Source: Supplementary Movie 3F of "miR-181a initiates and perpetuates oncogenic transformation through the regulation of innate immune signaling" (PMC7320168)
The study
The authors stably overexpress miR-181a in human fallopian tube secretory epithelial cells, the proposed cells of origin of most high grade serous ovarian cancers, and test what it does to their growth, nuclei, divisions and genome. The cells were immortalised, without viral oncoproteins, by hTERT, TP53 knockdown and mutant CDK4 (R24C).

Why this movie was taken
It is one of a set of live recordings used to follow nuclei and cell division. It shows FT237 cells overexpressing miR-181a (pmiR-181a). Green is H2B-GFP, a histone reporter delivered by BacMam that marks chromatin; here it is merged with a greyscale transmitted-light view of the cells. Single panel, inverted microscope, one image every 2 min; the printed clock (apparently h:min:s) runs from 0 to about 5 h 50 min. No scale is given. The movie's legend does not say which cell in the field to follow.

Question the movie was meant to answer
How do the chromatin and cell body of a miR-181a-overexpressing cell behave through division, and what is the outcome?

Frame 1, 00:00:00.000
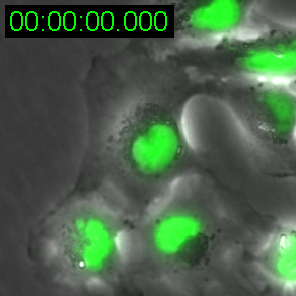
These fallopian tube secretory epithelial cells carry H2B-GFP in their nucleosomes, so the reporter shows where chromatin is, while transmitted light shows the cell bodies. In a normal division, chromatin condenses, the nuclear envelope breaks down and the cell rounds up. The spindle then aligns the chromosomes, the checkpoint holds anaphase until kinetochores are attached, and cytokinesis gives each daughter one nucleus. With TP53 knocked down and CDK4 insensitive to p16, these cells are poorly equipped to arrest after a faulty division. The experiment asks whether excess miR-181a makes such faults happen or persist.

At the start, the clearly visible cells are in interphase: they are spread and flat, with broad nuclei. The reporter is near saturation in this merge, but the H2B-GFP channel of the same field, recorded alone, shows smooth chromatin in the central cell's notched nucleus, without threads or a plate. Several neighbours are already abnormal. The lower left nucleus is lobed, with a few small chromatin bodies beside it on thin strands, either stalked buds or micronuclei. The two cells at the top are linked by a thin beaded H2B-GFP thread, probably a chromatin bridge from an earlier division. The central cell's lower right neighbour has only an indented nucleus, which may simply reflect pressure from a centrosome-Golgi region.

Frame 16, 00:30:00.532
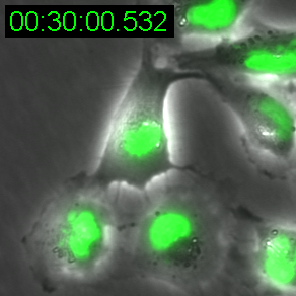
The central cell enters mitosis. Its H2B-GFP, seen without the transmitted light, brightens from about 0:16, turns granular by 0:24 and resolves into coarse threads at 0:26; one frame later it collapses into a smaller, ragged mass. This is prophase condensation followed by loss of the nuclear envelope at about 0:26-0:28. The chromatin area falls by roughly a quarter between 0:24 and 0:30. The notch seems to fill in the merged view, but that is saturation; the collapsing chromosomes still carry it at 0:30.

The cell body follows abruptly. Between 24 and 30 min the broad, flat sheet pulls in to a taller, phase-bright wedge, still tethered at its corners. In other cells, CDK1 dismantles focal adhesions while RhoA-driven actomyosin stiffens the cortex, making room for a spindle. Neither blebbing nor chromatin fragmentation is visible, so apoptotic shrinkage is unlikely. No metaphase plate has formed.

The neighbours stay spread, with interphase nuclei. The lower left cell's largest side body draws in against its nucleus as a lobe, while smaller bodies stay apart on or near thin strands.

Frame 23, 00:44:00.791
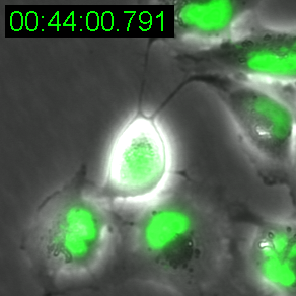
The central cell nearly completes mitotic rounding while its chromosomes start to gather toward a plate. Its flanks and lower edge draw in, fastest at about 34-40 min, turning the wedge into a tall, phase-bright teardrop; by 42-44 min the shape barely changes. Cortical tension and osmotic pressure probably drive this as adhesions are released. The smooth, unblebbed outline argues against apoptosis.

Two thin strands still run from its apex toward its old attachments near neighbouring cells. They are probably retraction fibres, which in other cells guide spindle orientation and later respreading.

In the merge H2B-GFP looks paler, but this is glare from the tall cell. Recorded alone, the chromatin is brighter and tighter than before, an oval mass by 0:42-0:44 lying across the teardrop's long axis, about 1.3 times longer than wide. Its frayed edges fit chromosome arms and chromosomes not yet drawn in, so this is prometaphase moving toward alignment. Only faint haze surrounds it, so little free reporter is evident.

The lower right edge cell, without rounding, shows a rounded chromatin mass bearing several petal-like lobes: a multilobed or multinucleate interphase cell rather than a dividing one.

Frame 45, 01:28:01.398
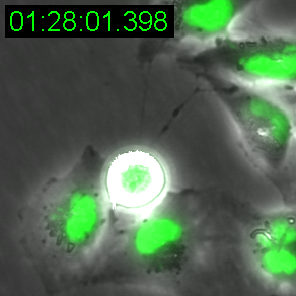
The central cell becomes fully rounded and forms a plate, but does not enter anaphase. Its apex retracts and it becomes a near-perfect sphere by about 74 min, then holds that shape, which fits a uniformly tense cortex with most adhesions released. Its body settles toward the two lower neighbours as the upper strands thin; the thicker one beads, probably as membrane and cytoplasm strand along a failing retraction fibre.

H2B-GFP recorded alone shows a bar at about 0:48-0:56, nearly 1.5 times longer than wide, with frayed edges: a metaphase-like plate seen nearly edge-on. From about 1:06 it widens into a mottled, rounder mass that lasts to 1:28. The plate may have tilted to face the viewer, or it may have loosened; a single view cannot separate these. No paired masses appear.

About an hour has passed since envelope breakdown. The checkpoint may be holding the cell for late or unstable attachments, but kinetochores are not labelled.

The neighbours remain in interphase. The right edge cell keeps its petal-like chromatin lobes without rounding.

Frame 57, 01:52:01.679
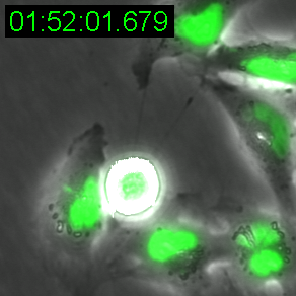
The central cell stays in mitosis: it remains a sphere with no elongation, furrow or blebs. Its H2B-GFP stays one mass, which tightens slowly and brightens between 1:28 and 1:52, as if chromosomes were being drawn back toward a plate or the plate were turning. It began rounding about 85 min ago. A scrambled-control cell filmed in the same study goes from the start of rounding to elongation in about 38 min, so this mitosis is long, though one cell each is no measure of the usual spread. Unattached kinetochores sustaining the checkpoint would explain it, but they are not labelled.

Its two upper fibres persist. The bead on the thicker one has moved outward, away from the body, probably as stranded cytoplasm drains toward the remaining attachment.

The interphase neighbours are migrating. The left one pushes a ruffled edge upward alongside the sphere, while its nucleus reshapes. The lower and right-hand cells draw together, and membrane folds appear between them after about 1:44, suggesting contraction or ruffling there.

The right-hand cell, now fuller in view, carries one large chromatin mass and several petal-like lobes converging on a common point, a multilobed or multinucleate state.

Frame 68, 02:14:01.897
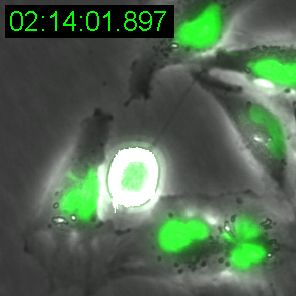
The central cell completes its plate and enters anaphase, about 106 min after envelope breakdown and 110 min after rounding began. H2B-GFP recorded alone narrows into a compact bar by about 2:00-2:10, lying across the line of the old upper fibres. At 2:12 the bar thickens, and at 2:14 it has split into two masses along that line. Checkpoint release, APC/C activity and cohesin cleavage are the expected cause. In the merge this shows only as a slightly oval sphere with an oblong chromatin profile, because glare hides the gap. There is no furrow yet. What delayed anaphase stays hidden.

The cell body also shifts back up toward its old attachments. Pushing by neighbours or tension in the remaining fibres could do this. One upper fibre becomes hard to see, while the bead on the other reaches the distal attachment, consistent with cytoplasm draining outward.

The interphase neighbours keep migrating: the left and upper cells extend dark, spiky-tipped protrusions toward each other, and the lower pair close up as their ruffled upper margin smooths into a taut edge. The right-hand cell's petal-like chromatin lobes travel together.

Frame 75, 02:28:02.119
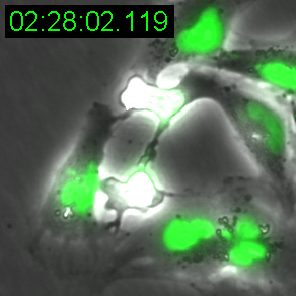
The central cell cleaves in two, but its chromatin does not separate cleanly. Between 2:14 and 2:16 the sphere elongates and its waist narrows; by 2:18 a deep furrow separates two rounded lobes, as expected when RhoA drives the contractile ring after anaphase onset. The division axis points along the old upper fibres, fitting guidance by retained adhesions.

H2B-GFP recorded alone shows two compact masses at 2:16, with roughly equal signal. From 2:20 each mass is drawn to a point facing its sister, and a faint H2B-GFP thread runs between the points through the membrane bridge. The old retraction fibres carry no such signal, so cytoplasm or haze is an unlikely source: this is a chromatin bridge. Unresolved entanglement, under-replicated DNA or a fused chromosome could cause it. In other human cells, chromatin trapped in the bridge holds off abscission through Aurora B, and an unresolved bridge can break or the furrow can regress (PMC8699595).

From 2:20 the upper daughter moves rapidly back along its fibres and both begin respreading, stretching the thread. A long, knotted bridge still joins them, so abscission is incomplete.

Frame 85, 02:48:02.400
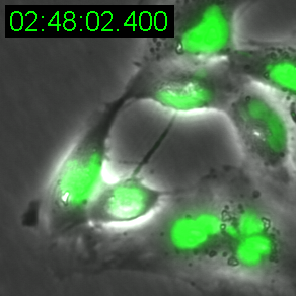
The daughters leave mitosis and rebuild interphase architecture while still joined by chromatin. As CDK1 activity falls, adhesions presumably re-form and the cortex softens. The upper daughter's bulging, phase-bright lobe is absorbed between 2:34 and 2:38 as the cell flattens, and the lower daughter flattens over similar minutes. The upper one spreads into contact with the left neighbour's protrusion.

H2B-GFP spreads and dims, consistent with decondensation and envelope reassembly, but neither nucleus is simple. The upper one stretches along the taut concave cell margin, and from about 2:42 sends out a faint lobe on a narrow neck at its far corner; the neck argues against a free micronucleus. The lower one opens into a ring around a central hole by 2:40-2:48, perhaps chromatin reassembled around the spindle pole.

The bridge's knot slides into the lower daughter, leaving a thinner, smoother, tense tether. The H2B-GFP thread inside it thins as it lengthens but persists as beads and fine segments between the nuclei, with a thicker stub on the lower one. Trapped chromatin therefore remains the likeliest reason for delayed abscission, which is not visible here.

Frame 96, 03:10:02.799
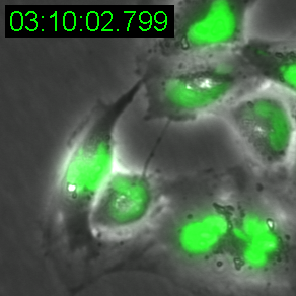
The daughters continue into early interphase, with nuclei still expanding and cell edges becoming motile. The upper daughter's taut, concave margin gives way from about 2:52 to a dark, ragged lamella that spreads into the gap, probably driven by Rac-Arp2/3 actin assembly on new adhesions. The lower daughter flattens as its bright rim fades, and its pointed side process is absorbed after 3:00.

H2B-GFP becomes dimmer over broader nuclei, fitting decondensation and thinning. The upper nucleus curves around a granular zone, possibly the reassembling centrosome-Golgi region, and the lower keeps its ring or C shape around another. The upper cell's faint patch stays tethered to its nucleus by a thin strand and travels with it, which favours a stalked lobe over a micronucleus.

The bridge thins from a cord to a beaded thread, bent near the lower daughter by 3:10. It still reaches both cells nearly an hour after furrowing, and a very faint H2B-GFP line still runs along it, so the chromatin bridge is stretched but not visibly broken. Bridges often last this long in other cells even without trapped chromatin.

The left neighbour retracts its outlying rear attachment. The old chromatin thread between the two top cells no longer reaches the upper of their nuclei by 3:10.

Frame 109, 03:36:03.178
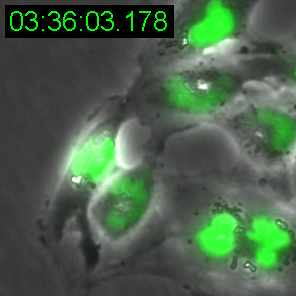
The upper daughter continues respreading, now along the bridge to its sister. Its dark lamella advances slowly, then between about 3:28 and 3:36 extends as a tongue that reaches the lower daughter's edge and splits the cell-free gap in two. Actin assembly probably drives this, with the bridge or its adhesions offering a track. The bridge straightened again after 3:10, so it is still under some tension, until the lamella obscures it in transmitted light.

The chromatin bridge outlasts that view. H2B-GFP recorded alone still shows a very faint thread between the nuclei at 3:28-3:36, and the lower nucleus is drawn out toward it as a distinct, brighter stub by 3:20-3:36. This is chromatin entering the bridge rather than only a stretched nucleus. In other human cells, nuclei joined by chromatin bridges are deformed by cytoskeletal pull through the LINC complex (PMC12528419). Abscission is therefore unlikely to have happened.

The upper nucleus is now a crescent around its granular zone, and the faint patch lies against one horn, which favours a lobe over a micronucleus.

The left neighbour's rear forks into two dark, ruffled processes, one partly withdrawing after 3:28. At lower right, the central cell's former neighbour has brought its bilobed nucleus close to the petal-shaped one at the edge.

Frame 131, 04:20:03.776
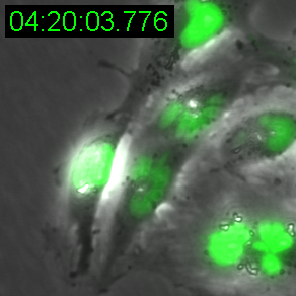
The daughters re-establish contact with their neighbours and each other, turning from compact post-mitotic cells into elongated, aligned ones, and their nuclei begin to converge. The large gap beside them narrows steadily and is closed by about 4:12, as the upper daughter and the cells on the opposite side advance, probably by lamellipodial crawling. The gap next to the left neighbour collapses by about 3:58 to a bright, steep-edged seam. The lower daughter lengthens along this seam and extends a tapered process away from its sister.

The distance between the nuclei falls by more than a third from about 3:44 to 4:20. The faint chromatin thread is still traceable to about 4:00, and the lower nucleus keeps its H2B-GFP stub pointed at its sister, so the linked nuclei are coming together rather than being severed. Contraction of the shared cytoplasm along a widening bridge would do this; simple crowding might too.

Both nuclei become more lobed: the upper crescent divides into segments around its granular zone, while the lower opens into a C of joined lobes, with a small ring-like one at its edge by 3:58-4:12. Pull from the bridge, cytoskeletal squeezing or imperfect envelope reassembly could cause the lobing.

The left neighbour draws its rear into a main tail with a thin side branch.

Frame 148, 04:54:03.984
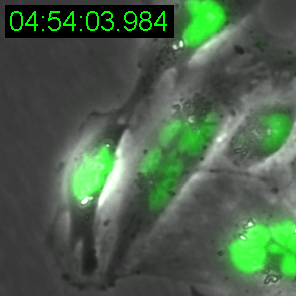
The two daughters complete the approach of their nuclei, and failure of cytokinesis becomes the likeliest outcome. The H2B-GFP masses keep converging, to well under half their widest separation, and at about 4:36-4:44 the lower nucleus's stub meets the upper nucleus, so that a short, thick chromatin link joins them. The two lie in what looks like one spindle-shaped body with continuous outer margins. No boundary crosses between the nuclei. Since a chromatin thread joined them from furrowing onward and abscission was never seen, the bridge has probably widened and the cells re-merged into one cell. Overlapping daughters squeezed together by their neighbours would look similar without a membrane marker, but would not explain the link.

Both nuclei stay strongly segmented, with oval lobes that look almost separate. That persistence, more than two hours after furrowing, fits envelope reassembly around a deformed chromatin mass, but cytoskeletal indentation remains possible.

The lower right cell flattens against the daughters along a straight, probably tensioned border, and a thin dark contact line straightens between it and the cell above it. The bilobed and petal-shaped nuclei at lower right move away together, with no boundary visible between them; they may share one cell, but this is unproven.

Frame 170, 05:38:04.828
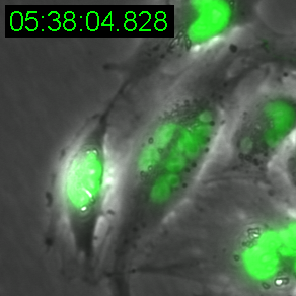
The former daughters now look most like one cell with a single chain of linked chromatin lobes, which strengthens the case for cytokinesis failure. By 5:24-5:38 the H2B-GFP lobes pack into one cluster. Recorded alone, the reporter still lets each part be followed: the upper daughter supplies an arch-shaped lobe and the larger mass beside it, the lower daughter an oval lobe and a short row of smaller ones, and the shortened chromatin link runs between them. The cleft along the cell's long axis is the space enclosed by these parts, not a division between sisters. No membrane is labelled, so overlapping sisters cannot be fully excluded. The faint rounded lobe at the cluster's upper end remains continuous with the upper daughter's nucleus in this channel, so it is unlikely to be a micronucleus.

The neighbour to the right carries a faint round body apart from its main nucleus, a better micronucleus candidate, whose origin was not recorded.

The left neighbour compacts into a spindle: its upper connection narrows after about 5:16 from a broad band to a thread, and its rear tail tapers, probably through actomyosin contraction and adhesion loss. The lower right cell's straight border with the former daughters becomes uneven by 5:30-5:38, suggesting relaxed tension or overlap.

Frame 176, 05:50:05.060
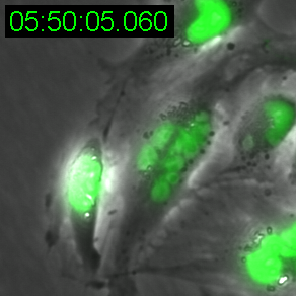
The former daughters end the recording as what is most likely one cell with a multilobed, linked pair of nuclei. Their H2B-GFP lobes stay packed around the same long cleft, with no re-separation and no visible boundary between sisters. This fits cytokinesis failure after a mitosis of about 110 min, with a persistent chromatin bridge as the probable cause. In other human cells, chromatin caught in the division plane is a common driver of furrow regression and binucleation (PMC12217976). Without a membrane marker the fusion is unproven, and one cell cannot tie it to miR-181a. The faint body at the cluster's upper end is an end lobe of the upper nucleus. A small H2B-GFP ring near the lower lobes persists, possibly chromatin around a nucleolus or a tiny lobe. The right neighbour's separate faint body also persists.

The left neighbour continues to detach: its upper thread thins until, by about 5:44-5:50, little visibly joins it to the now blunt cell tip. Its rear tail shortens into a thick stub, leaving dark remnants behind, probably through contraction and adhesion release. Its nucleus, notched and still bearing a small spike, is an interphase one. The lower right cell's border becomes scalloped, suggesting ruffling or slackening.

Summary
Mitosis couples chromosome segregation to rounding, cleavage and respreading, while H2B-GFP reports chromatin; the same field recorded in H2B-GFP alone resolves what glare hides here. The central cell starts flat, with a notched interphase nucleus. Its chromosomes condense into threads by 0:26, the envelope fails at about 0:26-0:28, and the body rounds, becoming a sphere by about 1:14. A bar-like plate forms by 0:48-0:56, broadens, then tightens again by 2:00-2:10. Anaphase starts between 2:12 and 2:14, about 110 min after rounding began, and a deep furrow forms by 2:18. The daughters respread by 2:48 with roughly equal chromatin, joined by a membrane bridge containing a thin H2B-GFP thread from 2:20, still traceable to about 4:00. The upper daughter's lamella covers the bridge from about 3:28. The nuclei become ring-shaped and lobed, converge from about 3:44, meet at about 4:36-4:44 and pack into one cluster by 5:24-5:38. The likeliest reading is that a chromatin bridge prevented abscission and cytokinesis failed, leaving one cell with linked, lobed nuclei. Neighbours stay in interphase and migrate.

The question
The movie answers this well for one cell, helped by its H2B-GFP-only counterpart. The chromatin aligns slowly (0:48-2:10), splits into two similar masses (2:14) and stays joined by a thread through the cleavage bridge (2:20-4:00). The lobed nuclei then come back together in what looks like one cell body (5:50), so the probable outcome is failed cytokinesis, which is also how the paper lists this recording. No membrane is labelled, so re-merging itself is inferred. A scrambled-control cell from the same study takes about 38 min from rounding to elongation and ends as two spread daughters, each with one compact nucleus; another miR-181a cell takes about an hour and leaves lobed nuclei. These are single cells with a different reporter, so they cannot attribute the delay or outcome to miR-181a; imaging light or the histone reporter could also contribute. What caused the chromatin bridge is unknown.

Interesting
1. Both daughter nuclei deform while tied to the chromatin bridge: the lower becomes a ring by 2:40-2:48 with a stub pointing into the bridge, and both are strongly segmented by 4:20. Bridge tension, which deforms nuclei in other human cells (PMC12528419), reassembly around the spindle poles or cytoskeletal squeezing could explain this. The lobing and bridge are clear; the link between them is a guess. Cutting the bridge with a laser, or LINC or myosin inhibition with lamin and BAF imaging, would test it.

2. The cell divides along the axis of its old upper fibres, and one daughter moves back along them. Retained adhesions may guide both the spindle and respreading, and the pull may also stretch the chromatin bridge. My confidence is moderate from a single division; laser-cutting the fibres or using adhesive micropatterns would test it.

3. Several neighbours already bear signs of faulty division without dividing here: a petal-shaped, multilobed nucleus at the lower right edge, small bodies on strands beside the left nucleus, a separate faint body in the right neighbour, and a chromatin thread joining the two top cells until about 3:00. Earlier failed divisions could have left these, and TP53 loss could let the cells persist. The structures are fairly certain, their origin a guess. Lineage tracking from birth, with membrane label, lamin staining and DNA content, compared with vector controls, would test it.

